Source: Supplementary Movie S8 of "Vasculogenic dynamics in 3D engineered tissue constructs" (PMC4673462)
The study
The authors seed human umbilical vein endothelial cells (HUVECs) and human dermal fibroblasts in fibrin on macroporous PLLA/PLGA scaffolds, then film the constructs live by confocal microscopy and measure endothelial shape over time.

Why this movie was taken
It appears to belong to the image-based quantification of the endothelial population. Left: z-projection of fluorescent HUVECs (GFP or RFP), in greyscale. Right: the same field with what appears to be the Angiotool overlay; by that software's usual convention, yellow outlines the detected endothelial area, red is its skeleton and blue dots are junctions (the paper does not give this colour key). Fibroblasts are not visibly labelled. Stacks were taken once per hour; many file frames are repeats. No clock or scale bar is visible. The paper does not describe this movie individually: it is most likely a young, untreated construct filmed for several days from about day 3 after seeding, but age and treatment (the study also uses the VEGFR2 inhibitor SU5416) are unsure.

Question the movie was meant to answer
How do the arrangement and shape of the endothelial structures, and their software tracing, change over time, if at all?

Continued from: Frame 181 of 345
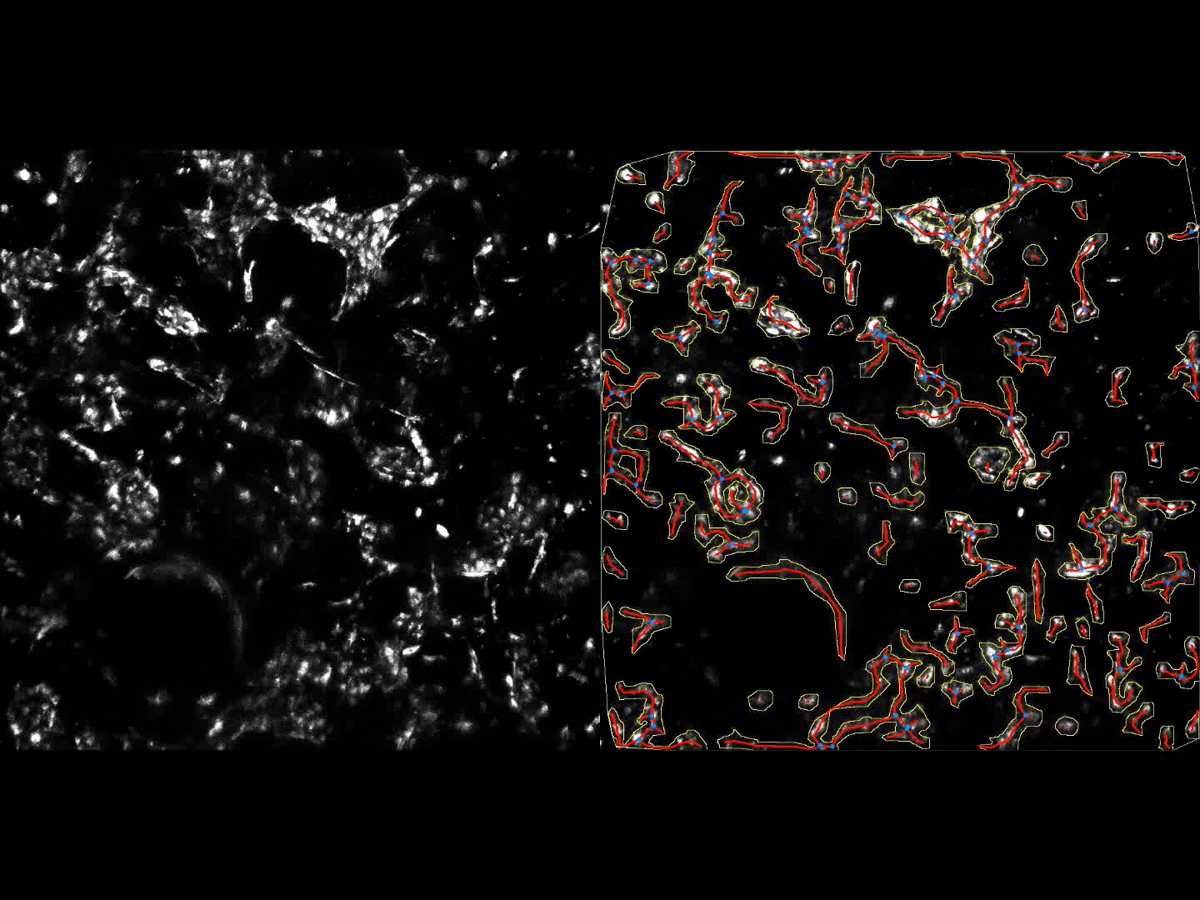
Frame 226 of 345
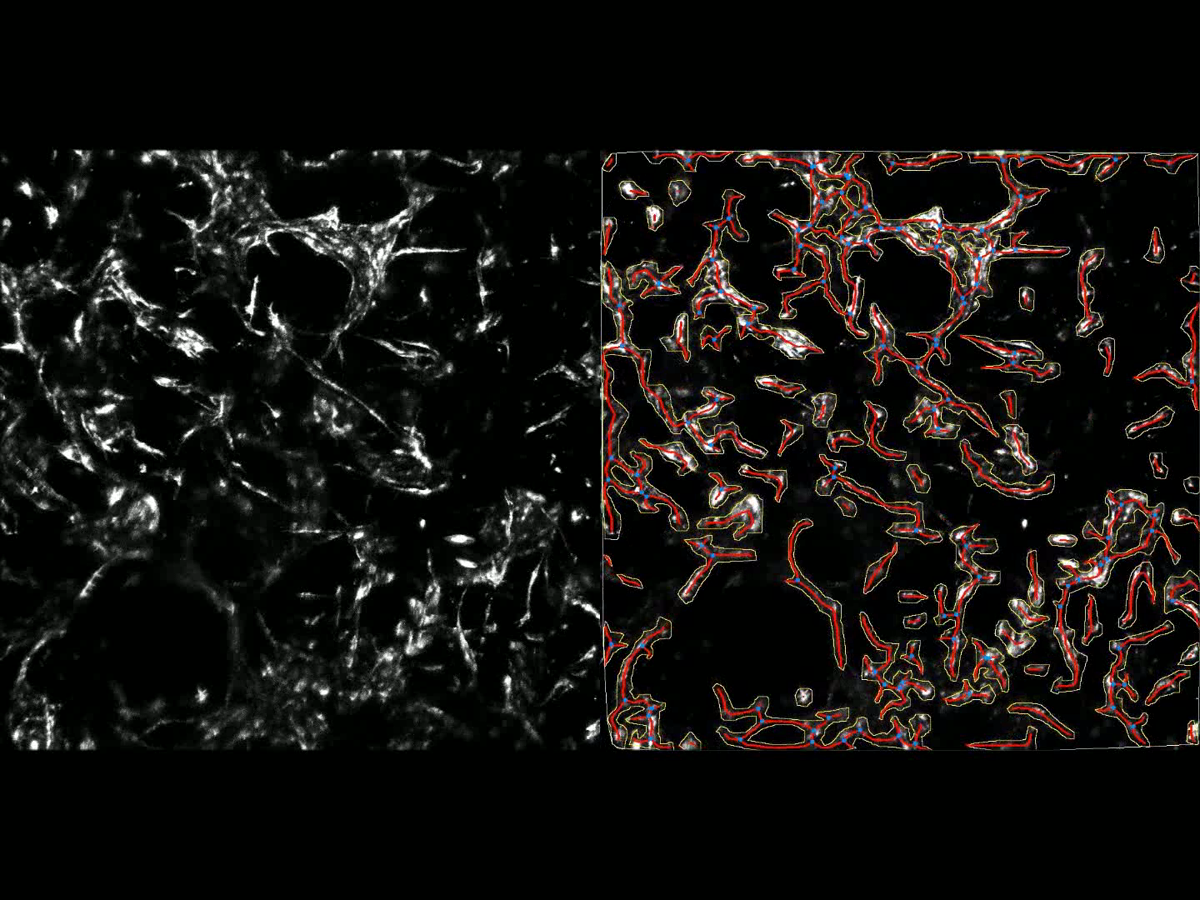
The HUVECs have shifted from breaking up to elongating and linking, mostly in the second half of this interval: endothelial area recovers from about 12% to 15% of the field and the traced skeleton lengthens by about a third from its low point. The large sheet regains its link to the trunk early and keeps it. Later its lower arm draws out into a thin strand that reaches the process-bearing cluster below the trunk, and this contact survives to the end. Cells there probably migrate along a shared, tensed track, leaving a smooth concave arch around the dark gap. The sheet also sends out a new straight spike on its far side.

Rounded and mottled islands elsewhere become spindles and strands, and a long cord assembles along the left edge. Because this happens across the field, a common cue is plausible. In the paired movie, the neighbouring construct labelled as inhibitor-treated keeps compact clusters and loses signal over the same hours, which fits VEGF acting through VEGFR2 if the inhibitor is SU5416, though that is one construct. Matrix tension, fresh medium or better focus could contribute here.

The process's traced link to the hooked cluster fails early, but its fluorescence now runs almost up to that cluster. Elongated cells also line part of the lower-left arc, which favours a pore edge over a bubble.

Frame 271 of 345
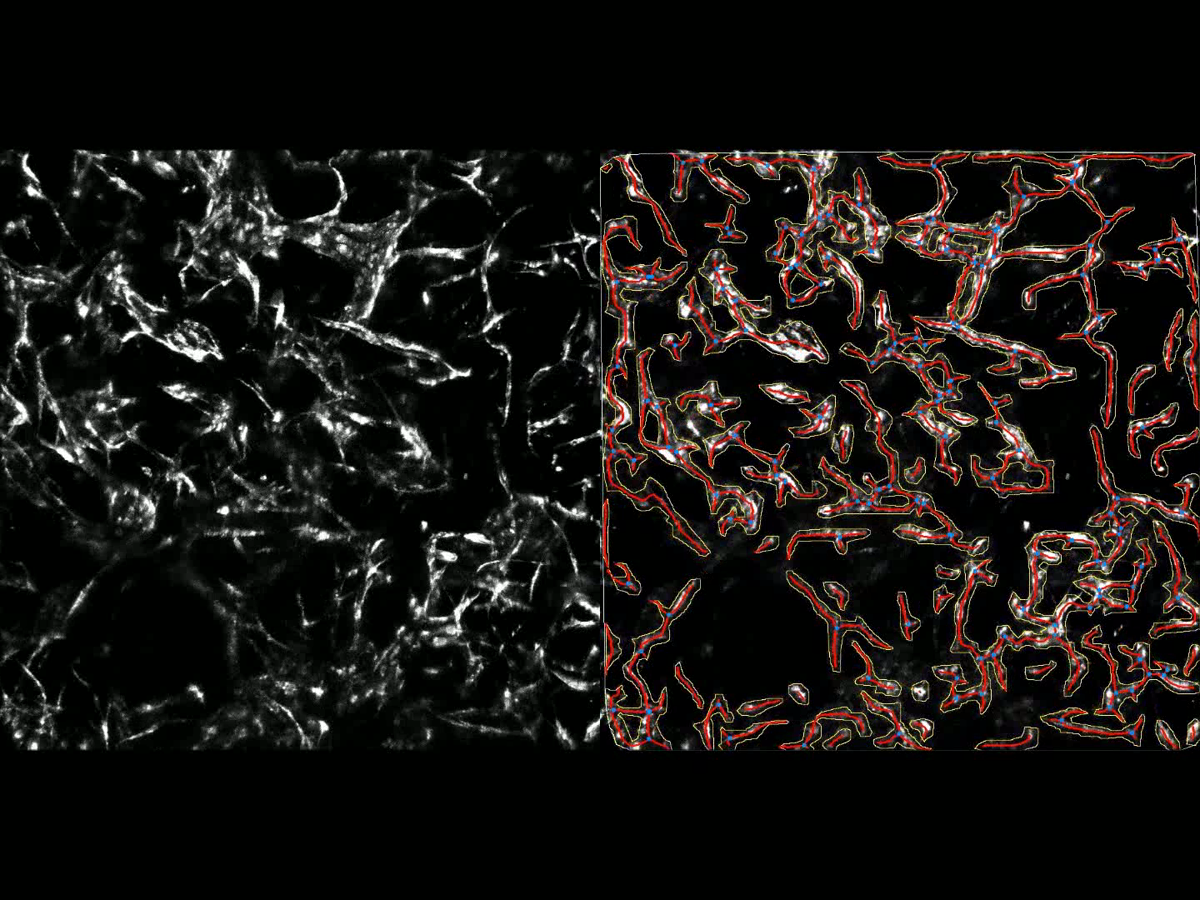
The HUVECs are now joining neighbourhoods into a coarser plexus, extending the linking phase, with the clearest gain at lower right. There, separate upright strands and islands become joined by cross-bridges around mid-interval, enclosing several small meshes. Some sides later shift or open, but the plexus stays linked through its lower hub, so its cells probably keep remodelling while alternative contacts hold the group together.

Along the right side, short islands align into a long, slender cord reaching down almost to this plexus. The large sheet's far-side spike meets that cord, and a new arm rises from the sheet's upper edge, consistent with endothelial cells migrating or elongating toward neighbours, probably along matrix or fibroblast tracks.

The sheet's lower arm changes partner: it now joins the oblique strand beside it, so its contact with the process-bearing cluster did not last. The long process also loses continuity. Depth drift may contribute to these changes, and meshes in projection do not demonstrate lumens.

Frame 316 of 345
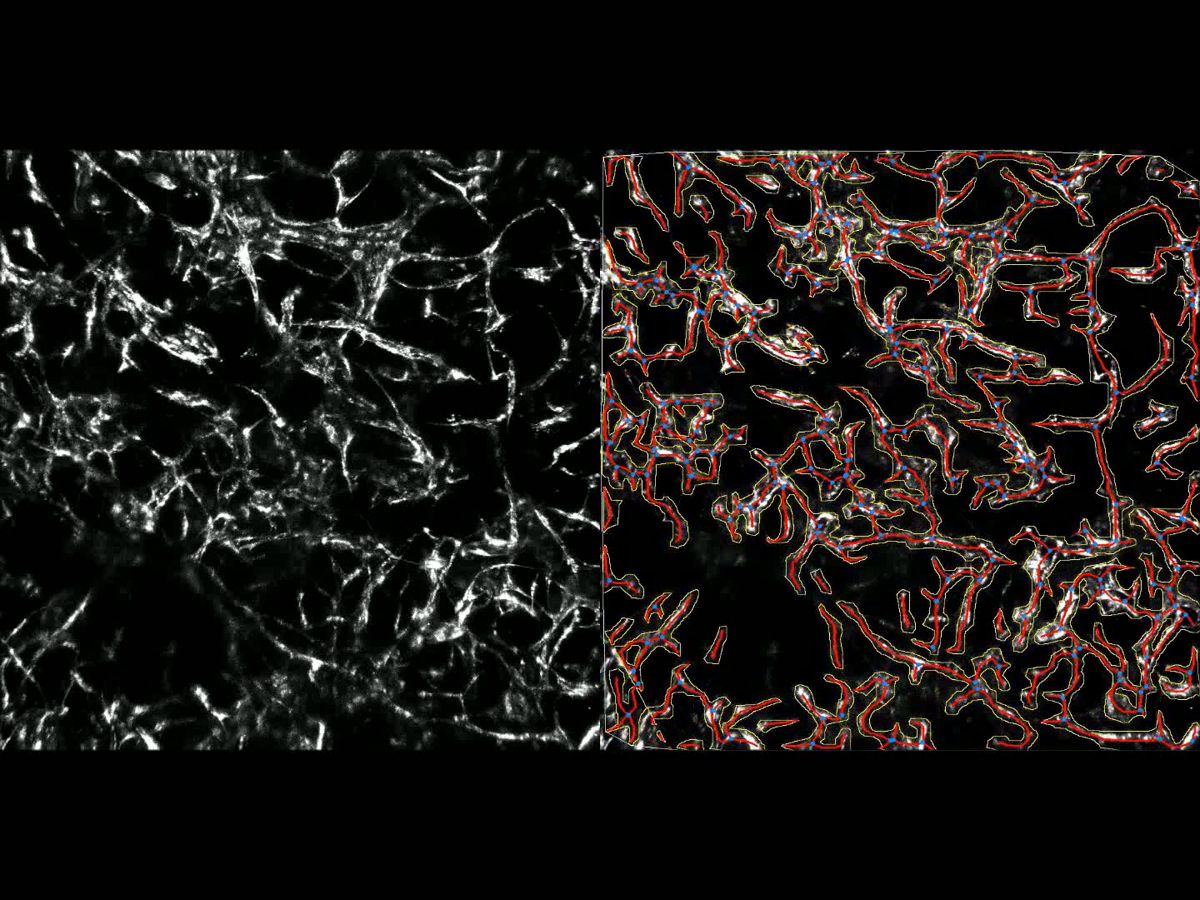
The HUVECs are extending the plexus into longer runs, and several links now last. Two strands above the large dark pore fuse early into one lengthwise cord that persists to the end, later joining the mid-field cluster above it. Along the right side, the slender cord closes its remaining gap and reaches the lower-right plexus late, after sprouting a side arm. Cells probably elongate and migrate along tensed matrix or fibroblast tracks, with VE-cadherin junctions securing successful meetings.

The trunk's lower strand grows down to mid-field and keeps its contact with the cells there. Its traced link to the oblique strand is less steady: it forms, opens for several time points, then is regained at the end. The sheet's own lower arm is finally traced apart, though its fluorescence nearly touches.

Remodelling still removes contacts: the left-edge cord splits into separate groups, and the lower-right plexus's boxy mesh opens as finer strands spread around it. Its lower hub is broken up, so the redundancy I proposed did not preserve that layout. Many strands look thinner and sharper, consistent with elongation, although a focus change could contribute.

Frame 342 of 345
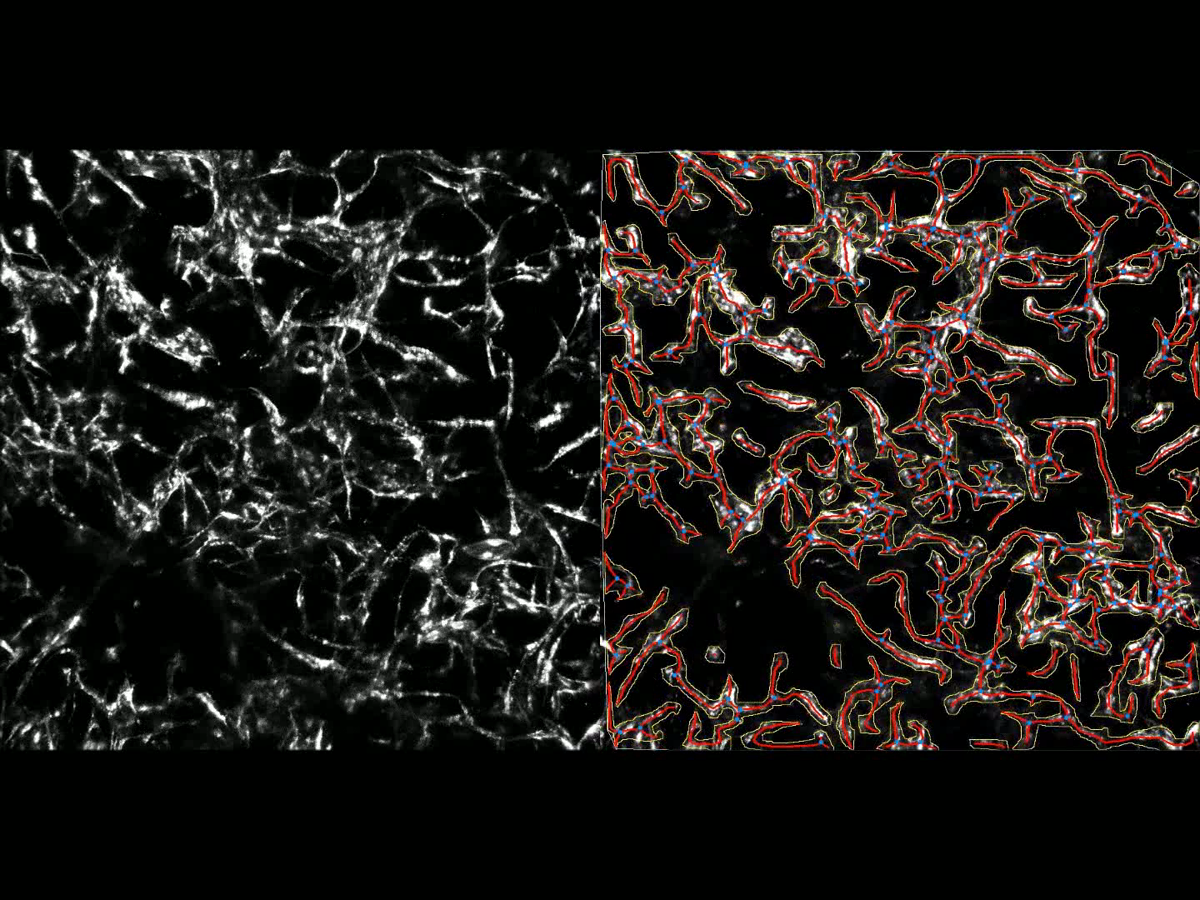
The HUVECs are rerouting the plexus: some lengthwise runs break while cross-links join neighbourhoods that were separate. The cord above the large pore first continues into the lower-right plexus, then parts before mid-interval. Its near end breaks into short groups, while its far part bends into a long arching strand, so the persistence I reported did not last.

The mid-field strand meets the right-hand cord's side arm by the second update and stays traced to it past mid-interval, but the link is open again in the last time points, leaving the side arm as a free tip. The sheet's lower arm does better: it rejoins the oblique strand early and is still traced to it at the end, when that junction continues down into mid-field and the trunk's lower strand has lost its trace. A traced route thus runs from sheet through mid-field to the lower-right plexus, although the right-hand cord itself is traced apart above its side arm.

The lower-right cells regroup into compact meshes, probably by sliding and exchanging junctions under tension. Late strands look broader and mottled, so a depth change could contribute. The small ring beside the oblique strand could be a cell curled around a vacuole, lumen or bubble; projection cannot decide.

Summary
HUVECs in this construct build a plexus by repeatedly making, testing and dropping contacts rather than by steady growth. The file holds 92 distinct time points, so at one stack per hour it spans about 91 hours. At frame 1 the cells form a broad sheet, a long cord, patches and many islands. By frame 50 (about 13 hours) some strands have condensed while the long cord breaks up. Through frames 95–178 cells pack into a trunk beside the sheet, but thin bridges keep failing, the sheet becomes mottled and spiky, and endothelial area falls from about 24% of the field at the start to 15%. At frame 181 (about 48 hours) the tissue shifts and turns by a few degrees in one step, so changes there are not migration. By frame 226 many cells are spindles or strands, and the sheet has drawn out arms around a dark gap. From 271 to 342 strands cross-link and reroute into a finer, more extensive plexus, and area returns to about 25%. The sheet–trunk region outlasts most thin links. Migration and elongation under matrix tension, with VE-cadherin junctions and VEGF signalling, probably drive this, but none was measured here.

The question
The endothelial structures clearly change from broad patches and separate islands (frame 1), through a fragmented phase (50–178), to elongated strands (226) and an interconnected plexus (342). The tracing follows this non-monotonic course: skeleton length falls by about a quarter before frame 178, then rises to about 1.4 times its starting value, with more junctions and meshes and about half as many separate pieces as at the start. Endothelial area only returns to its starting level, so the late gain is mainly in shape and connection. Individual links are less reliable: traces break where fluorescence still bridges cells, junctions fall inside sheets, and depth changes around frame 181 alter local counts. The late plexus is visible in the raw fluorescence, so the overall trend is not just a tracing effect. The paired Movie S7 shows this field unlabelled beside a construct marked "Inhibitor added", so this is probably its untreated control. S7 also shows a second fluorophore, lying mostly on the same structures but not traced here. Lumens and the rates of single links cannot be judged.

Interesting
First, the recovery begins just after the cultures were probably handled. In Movie S7 both constructs lose endothelial area at similar rates until the inhibitor label appears, two time points before the jump. Afterwards this one roughly doubles its area in the matching channel while the labelled one falls by about half and forms no strands. Fresh medium or VEGF may start the rebound, and it may need VEGFR2. Confidence is moderate, because this is one construct each, with different starting shapes and possible depth changes. Replicates with and without SU5416, and with medium changed or left alone, would test this.

Second, the sheet–trunk region stays in place while thin links turn over, so it may be an anchored, tension-bearing hub, perhaps on scaffold. I am confident of its persistence, but not of the cause. Imaging the scaffold and laser-cutting an arm to measure recoil would test this.

Third, the lower-left area below the original long cord becomes a large endothelial-poor gap. The cord's remnant curves along its edge until frame 178, elongated cells rim it at 226, and it is still sparse at 342. It may be a scaffold pore, bubble, degraded fibrin or fibroblast-filled space. Confidence in the gap is fairly high, in its identity low. Labelled fibrin and fibroblasts would distinguish these.

